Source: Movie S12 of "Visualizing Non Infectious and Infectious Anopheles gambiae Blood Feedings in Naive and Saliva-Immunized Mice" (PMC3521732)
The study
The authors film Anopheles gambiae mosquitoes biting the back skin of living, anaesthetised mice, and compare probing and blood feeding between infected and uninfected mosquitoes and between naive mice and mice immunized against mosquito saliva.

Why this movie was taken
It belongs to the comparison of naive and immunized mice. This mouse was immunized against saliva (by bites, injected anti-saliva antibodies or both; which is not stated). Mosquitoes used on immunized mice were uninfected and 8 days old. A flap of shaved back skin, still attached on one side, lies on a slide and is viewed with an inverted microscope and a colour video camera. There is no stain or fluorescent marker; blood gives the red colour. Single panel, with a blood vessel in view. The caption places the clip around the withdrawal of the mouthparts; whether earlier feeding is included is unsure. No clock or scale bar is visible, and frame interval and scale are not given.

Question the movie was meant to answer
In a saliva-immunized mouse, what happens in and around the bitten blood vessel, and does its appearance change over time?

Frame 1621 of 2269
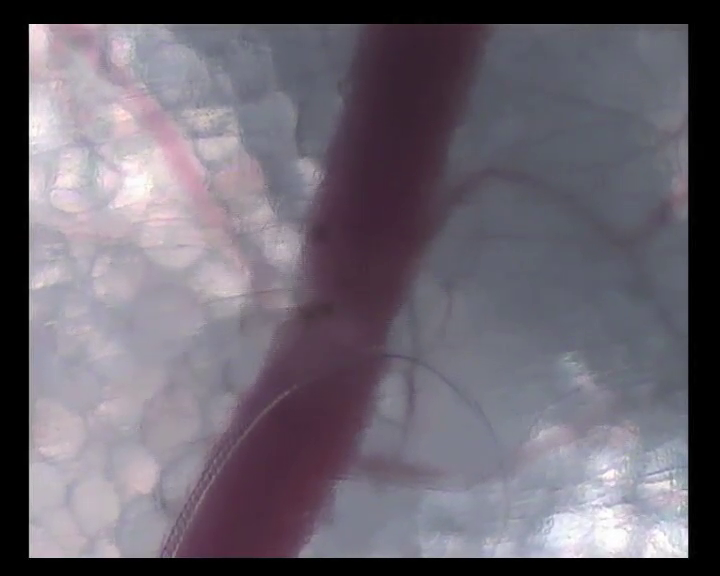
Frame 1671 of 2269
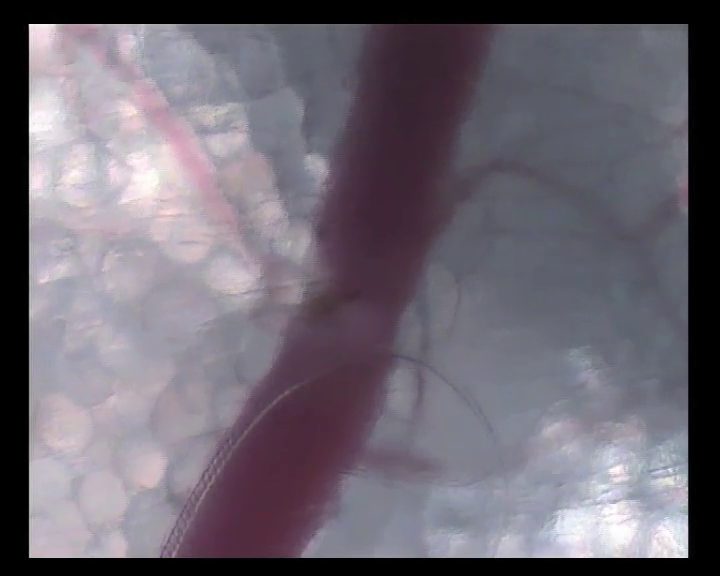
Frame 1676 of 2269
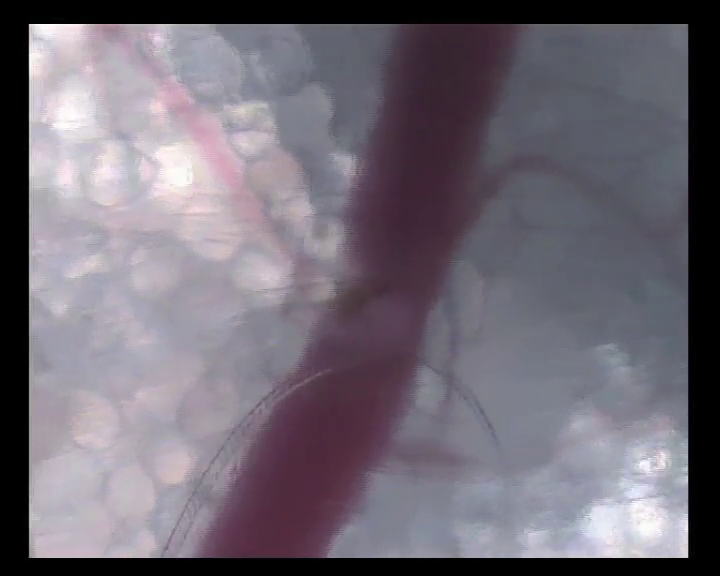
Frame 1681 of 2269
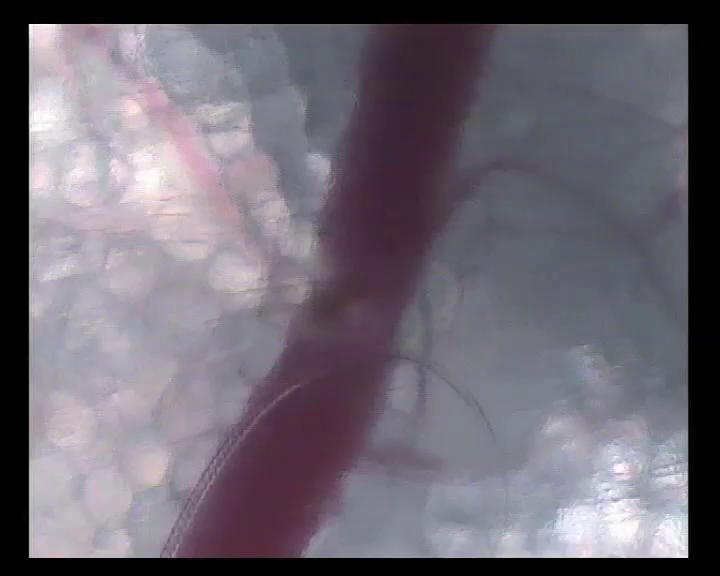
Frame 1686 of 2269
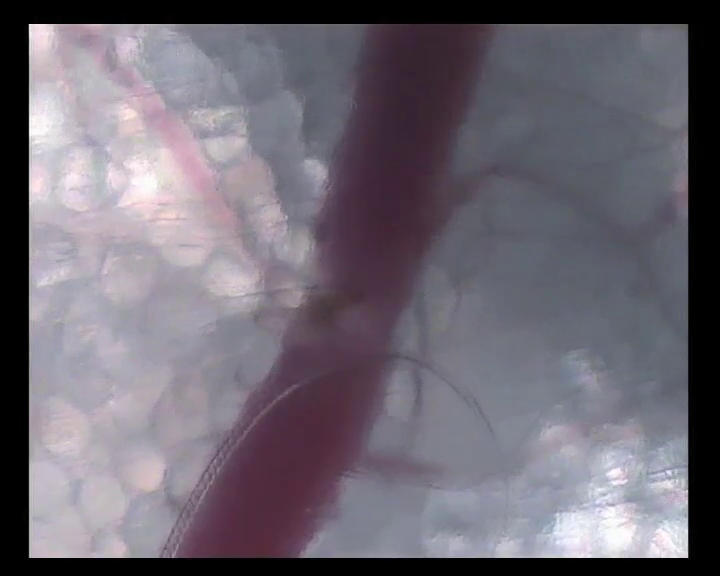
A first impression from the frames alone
After long stillness the mosquito pulls its mouthparts back and pushes in again, leaving a lasting dent. The notes and frames show the brownish end leaving its long-held place, retreating to the fat-side wall and going forward again, dragging fat with it. The wall is then stepped inward and remains so to the end. A lasting dent after a brief movement suggests held wall, tethered connective tissue or local injury rather than simple elastic pushing. This could be an interrupted withdrawal or a search for a better position as blood uptake falls; both are guesses.

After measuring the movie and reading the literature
Mosquito half-withdraws, pushes back in, leaving vessel shifted
In one film of one bite, a mosquito that had held still in a vessel pulled its mouthparts back almost to the vessel wall and pushed them in again, after which the nearby wall and fat stayed displaced, some of it relaxing before the film ended and some remaining while the mouthparts were still in place.

This report rests on one event in one bite. The test that would decide its cause, whether the dent recoils when the mouthparts leave, cannot be run, because they never leave in this film.

A mosquito's fascicle sits across a large skin vessel of a saliva-immunized mouse for about 1,590 frames with its tip in one place. Between frames 1593 and 1613 the tip slides back about 75-80 pixels to the fat-side edge of the vessel. By 1637-1657 it is within about 10 pixels of its old position. It moves far more than any tissue, so it is not a tissue fibre.

The tissue follows. At full retreat the fat at the entry is pulled back 12-13 pixels, distant fat 3. After re-entry the near fat lies about 3 pixels further in than before, while distant fat is back in place. The wall on that side steps inward at every row tested near the entry. Across three reference patches and three grey levels the step was inward in 81 of 81 tests and larger than any earlier step in 66. Sharpness hardly changes and the fat does not redden.

The first reader's account needs narrowing. A whole-field jolt at 1673-1685, of unknown origin, adds a second step. The dent lasts only near and above the entry; just below, it vanishes or reverses, and one row depends on the grey level chosen. The far wall also moves outward at some rows, so part is a shift of the vessel.

The best explanation is ordinary mechanics, inferred and not tested here: the re-seated mouthparts hold the wall and fat inward. In Movie S2 a displaced vessel settles within about 20 frames as the stylets leave, though that may not have been a vessel puncture. Injury is less likely, since withdrawal in Movie S3 bleeds obviously, but is not excluded. The motive cannot be told.

The paper's white area is no brighter just after re-entry, steps up across the jolt and then grows. A causal link to the re-seating is a guess.

The paper treats the white area and suction collapse but, in the passages and figures examined, not this re-seating. Its legend says the mouthparts have been withdrawn; the decoded file shows them still there. The pull and push of tissue by reciprocating mouthparts is known from needle models. What is left as new is one timed example inside a living vessel, of modest interest.

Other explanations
1. Mouse, flap or stage movement. First step about 0.1; for the extra step at 1677 about 0.5. For: the jolt moves far fat by 30 px, and residual offsets of 1-4 px remain everywhere. Against for the first step: far fat is back at +0.1 px before the jolt, and the step appears under 3 references.
2. Local injury or torn tethers. About 0.1. For: the upper offset persists about 600 frames. Against: no blood in the fat whereas withdrawal in S3 gives an obvious bleed by frame 121; lower wall recovers. No tissue structure was imaged, so it is not excluded.
3. White plug or suction reshapes the lumen. About 0.1. For: the patch brightens later, further inward movement at y=275 and narrowing continue after the jolt. Against for the first step: it is complete by about 1641, before the patch brightens, and the far wall moves outward.
4. Focus, threshold or registration error. About 0.05. For: 15 of 81 tests fall within earlier variation. Against: all 81 are inward, sharpness is stable, fat tracking agrees.
Motive (interrupted withdrawal, search for flow, blocked canal): cannot tell.

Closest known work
Nearest: PMC3521732 (source, opened). Same movie, white area, flexible probing, suction narrowing. Left as new: one timed retreat and re-seating within a vessel and the tissue offset that follows it.
PMC7376018 (opened): needle modelled on mosquito mouthparts; retraction pulls and advance compresses tissue, notches anchor it. Same mechanics in a phantom, not a bite.
PMC2667259 (opened): immune complex at the proboscis tip in passively immunized mice. Bears on the white patch only; anti-sporozoite antibody, infected mosquitoes, ear; uninfected mosquitoes negative.
PMC4549640 (opened): labrum sensilla and vessel finding; no wall imaging in the passages read.
PMC6395645 (opened): disabling an antiplatelet saliva protein prolongs probing; behaviour only.

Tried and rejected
Phase correlation gave near-zero drift on the right-hand patches and was dropped for template tracking. An automatic darkest-spot tracker jumped to the fixed tissue line; only its 1609-1617 hits were kept, checked by eye. A brown-colour index was too blocky to track. Peak-brightness tracking of the patch locked onto the edge of its box. S2 fat-cell tracks failed around stylet passage; only the vessel track was used. The right wall at y=210 was too low in contrast to use.

